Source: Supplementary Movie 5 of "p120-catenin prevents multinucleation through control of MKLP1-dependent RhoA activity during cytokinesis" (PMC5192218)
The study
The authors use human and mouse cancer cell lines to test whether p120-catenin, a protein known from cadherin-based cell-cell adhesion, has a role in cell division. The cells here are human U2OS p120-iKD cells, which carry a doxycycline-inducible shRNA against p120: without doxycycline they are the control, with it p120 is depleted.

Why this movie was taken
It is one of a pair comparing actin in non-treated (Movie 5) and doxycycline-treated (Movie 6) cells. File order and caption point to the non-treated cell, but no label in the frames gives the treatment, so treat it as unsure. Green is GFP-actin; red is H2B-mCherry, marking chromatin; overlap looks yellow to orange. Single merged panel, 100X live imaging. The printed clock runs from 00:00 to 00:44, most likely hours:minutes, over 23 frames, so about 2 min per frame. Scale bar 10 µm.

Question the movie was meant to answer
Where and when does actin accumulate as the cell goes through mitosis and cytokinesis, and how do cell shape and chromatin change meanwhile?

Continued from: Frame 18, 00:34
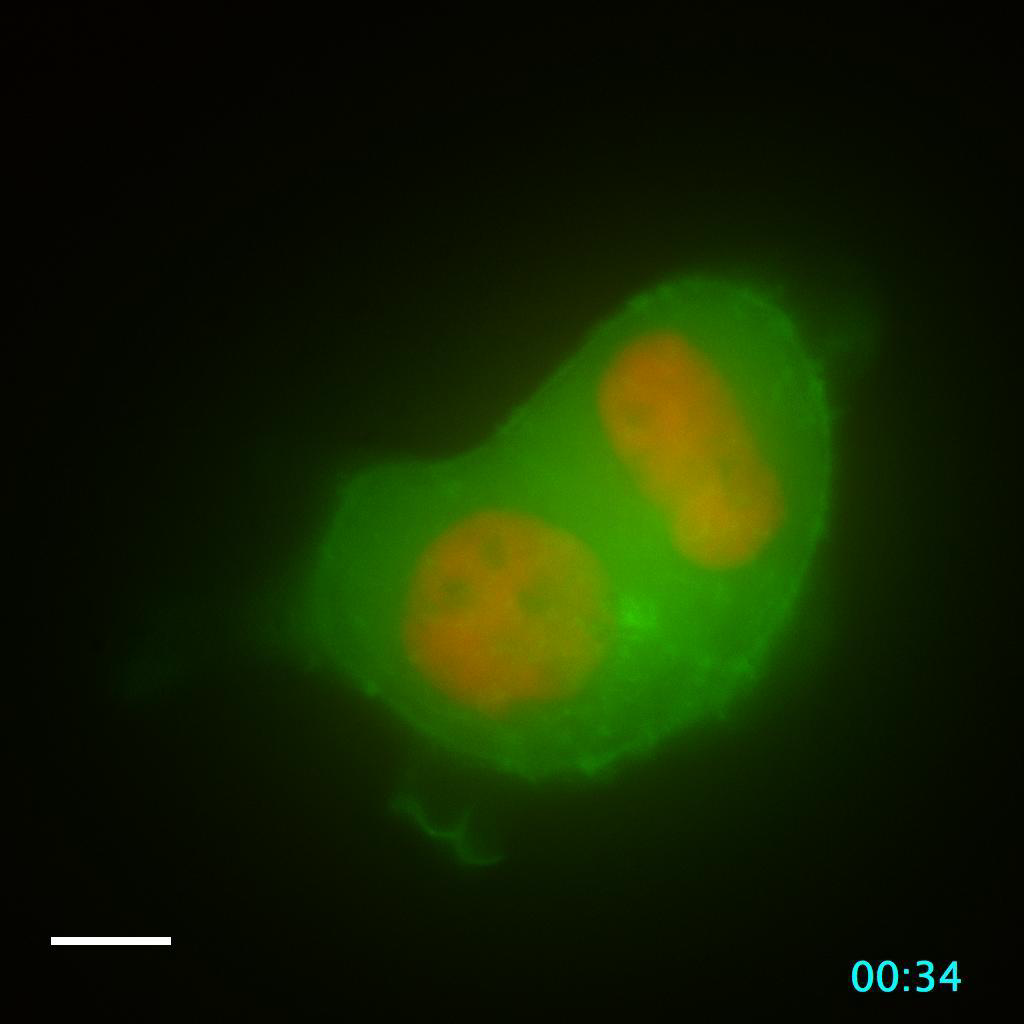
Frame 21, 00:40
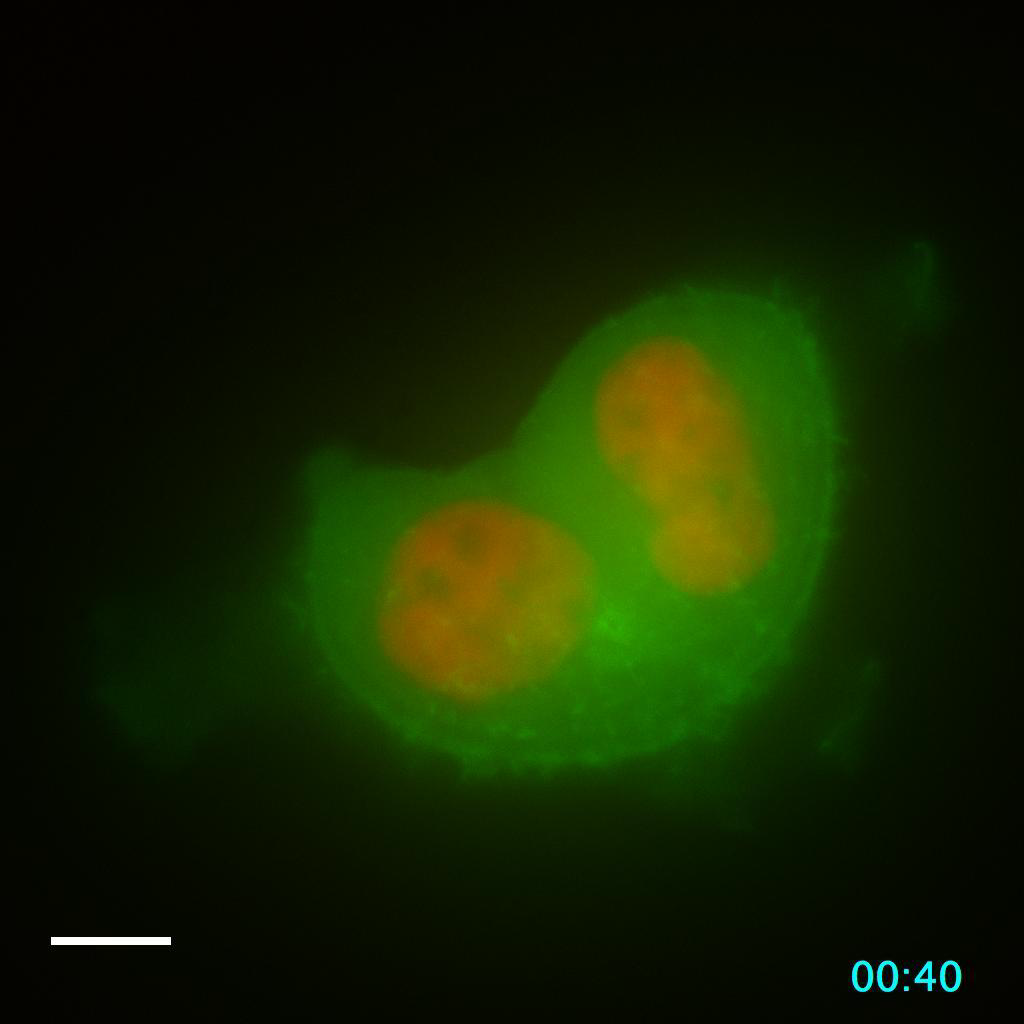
The daughters keep respreading while the actin remnant between them persists without widening, so cytokinesis remains unresolved rather than visibly failing. The GFP-actin patch, about 3 µm across, shows as a loop at 00:36 and 00:38 and as a dimmer, less regular cluster by 00:40. Between 00:34 and 00:40 it ends up displaced by about 2 µm along with the disc-shaped nucleus, keeping about 10.5 µm from its centre, as a bridge remnant carried by that daughter might, although a cortical actin cluster could do the same. The nuclei stay about 20 µm apart, so their earlier slight approach has not continued. The surviving outer notch is shallower at 00:38 and deeper at 00:40, when the disc-bearing half pushes out a small knob at the corner beside it. This change reports edge movement and says little about the furrow. No boundary between the daughters appears.

Both sides extend thin, dim sheets. The process beside the disc-bearing half broadens and reaches about 18 µm beyond the thick body, while its sister places an actin patch about 9 µm out. The ruffle seen at 00:34 is gone by 00:36, consistent with rapid lamellipodial turnover.

The bar-shaped nucleus becomes more clearly two-lobed, with an indentation facing its sister, probably through uneven chromatin expansion or reshaping. Probable nucleoli persist in both nuclei.

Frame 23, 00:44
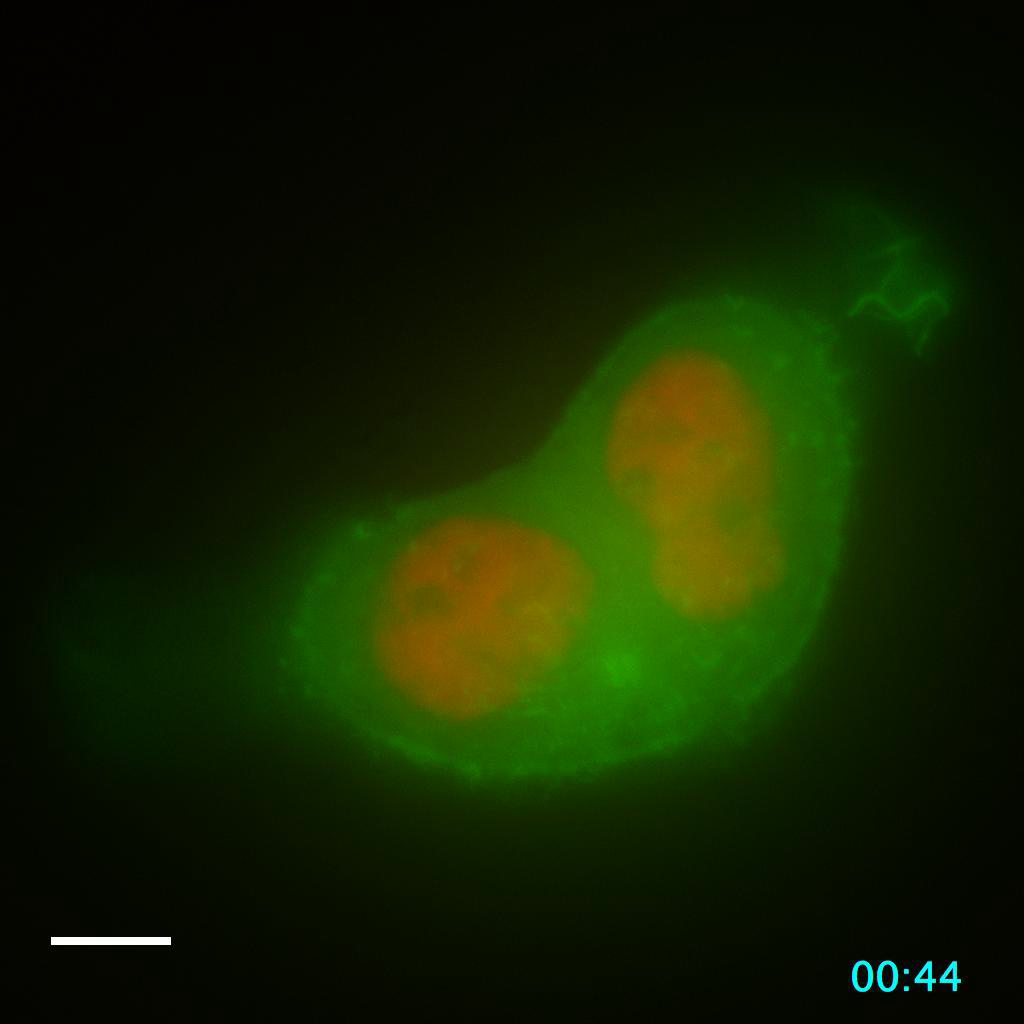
The daughters are still respreading as the movie ends, and whether cytokinesis finished is still unresolved. The division-site GFP-actin remains a patch about 3 µm across but shifts steadily by about 4 µm toward the convex side, farther than either nucleus, so my idea that the disc-bearing daughter carries it is now weaker. A flexible bridge pulled by both cells could move this way, as could a cortical actin cluster. The nuclei stay about 20–21 µm apart. The surviving notch opens as the disc-bearing half withdraws a corner beside it, and no boundary appears, so a binucleate cell remains possible.

Beyond the bar-bearing half, the outer actin patch dims at 00:42, then resolves by 00:44 into a wavy line about 8 µm long with side strands. This is probably a folding lamellipodial edge, although focus may sharpen it. The opposite process persists as a dim sheet.

The bar-shaped nucleus broadens slightly and its chromatin-poor gaps grow clearer, fitting continued decondensation around probable nucleoli.

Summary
This U2OS cell uses its spindle to separate chromosomes and its actin cortex to change shape. At 00:00 it is round, with condensed chromosomes, most likely a metaphase plate seen face-on or tilted. Anaphase is visible at 00:04. By 00:06 a two-sided furrow has narrowed the equator from about 28 to 16 µm, and the chromosome sets lie 20 µm apart. In animal cells generally, spindle signals activate RhoA at the equator, and actin with myosin II drives such ingression.

GFP-actin forms a band about 10 µm long between the daughters by 00:10, then shrinks to a 6 µm focus by 00:16–00:18 and a loop of about 3–4 µm from 00:20. Meanwhile chromatin decondenses and its edges smooth, and probable nucleoli become clearer. From 00:16 one daughter respreads, and its sister follows by 00:22, both extending short-lived, actin-rich protrusions. A boundary between the daughters stays visible until about 00:28–00:30 and is gone by 00:32. A 3 µm actin patch persists to 00:44, so either a narrow bridge between overlapping daughters or a binucleate cell remains possible. The persistent narrow loop and steady nuclear spacing favour the bridge.

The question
The movie answers this partly. Actin is mostly diffuse with a faint cortical rim at 00:00, shows a possible equatorial streak on one flank at 00:04, becomes stronger through the furrowing waist at 00:06, and concentrates between the daughters from 00:08. It then shrinks in extent rather than vanishing: the loop or patch stays roughly 20% brighter than its surroundings through 00:42, while the whole cell dims, probably by bleaching. From 00:16 actin also marks protrusions, clearest at 00:22, 00:34 and 00:44. Shape runs from sphere to furrowed pair to spread form, while chromatin goes from condensed chromosomes through two plates to two smooth nuclei; these sequences are clear. The ring itself is poorly resolved because diffuse signal and overlapping lobes obscure it, and abscission is not shown.

This cell makes no large blebs. In the companion movie captioned as doxycycline-treated, the cell throws out large blebs from 00:04, actin brightens strongly at blebbing regions away from the furrow, and the chromosome sets swing back from about 11 to 7 µm apart at 00:12 before separating again. The contrast fits this cell being the untreated control, but one cell of each kind cannot establish p120's role.

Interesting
First, the daughters' boundary fades although the actin focus persists. It drifts about 8 µm toward the convex flank, relative to the nuclei, between 00:22 and 00:44. This could be a mobile bridge remnant or a cortical cluster after furrow regression; I lean weakly toward the first. The nuclei's slight approach does not decide it, since in the paper's untreated transmitted-light movie daughter nuclei also draw closer, from about 25 to 20 µm, after a narrow bridge has formed. A membrane marker, midbody markers such as MKLP1 or CEP55, z-stacks and longer imaging would separate them.

Second, one daughter respreads about 4–6 minutes before its sister. I am fairly sure of the delay here, but not that it is general. Spindle tilt may have left that daughter closer to the substrate, or adhesions may have been inherited unequally. Side-view imaging with paxillin, across many divisions, would test this.

Third, one nucleus becomes two-lobed, with an indentation facing its sister, while the other stays rounded. The shape is clear, the cause uncertain: uneven nuclear envelope reassembly, cytoskeletal indentation or viewing angle. Lamin and microtubule markers in three dimensions, with brief actin or microtubule inhibition after anaphase, could distinguish them.

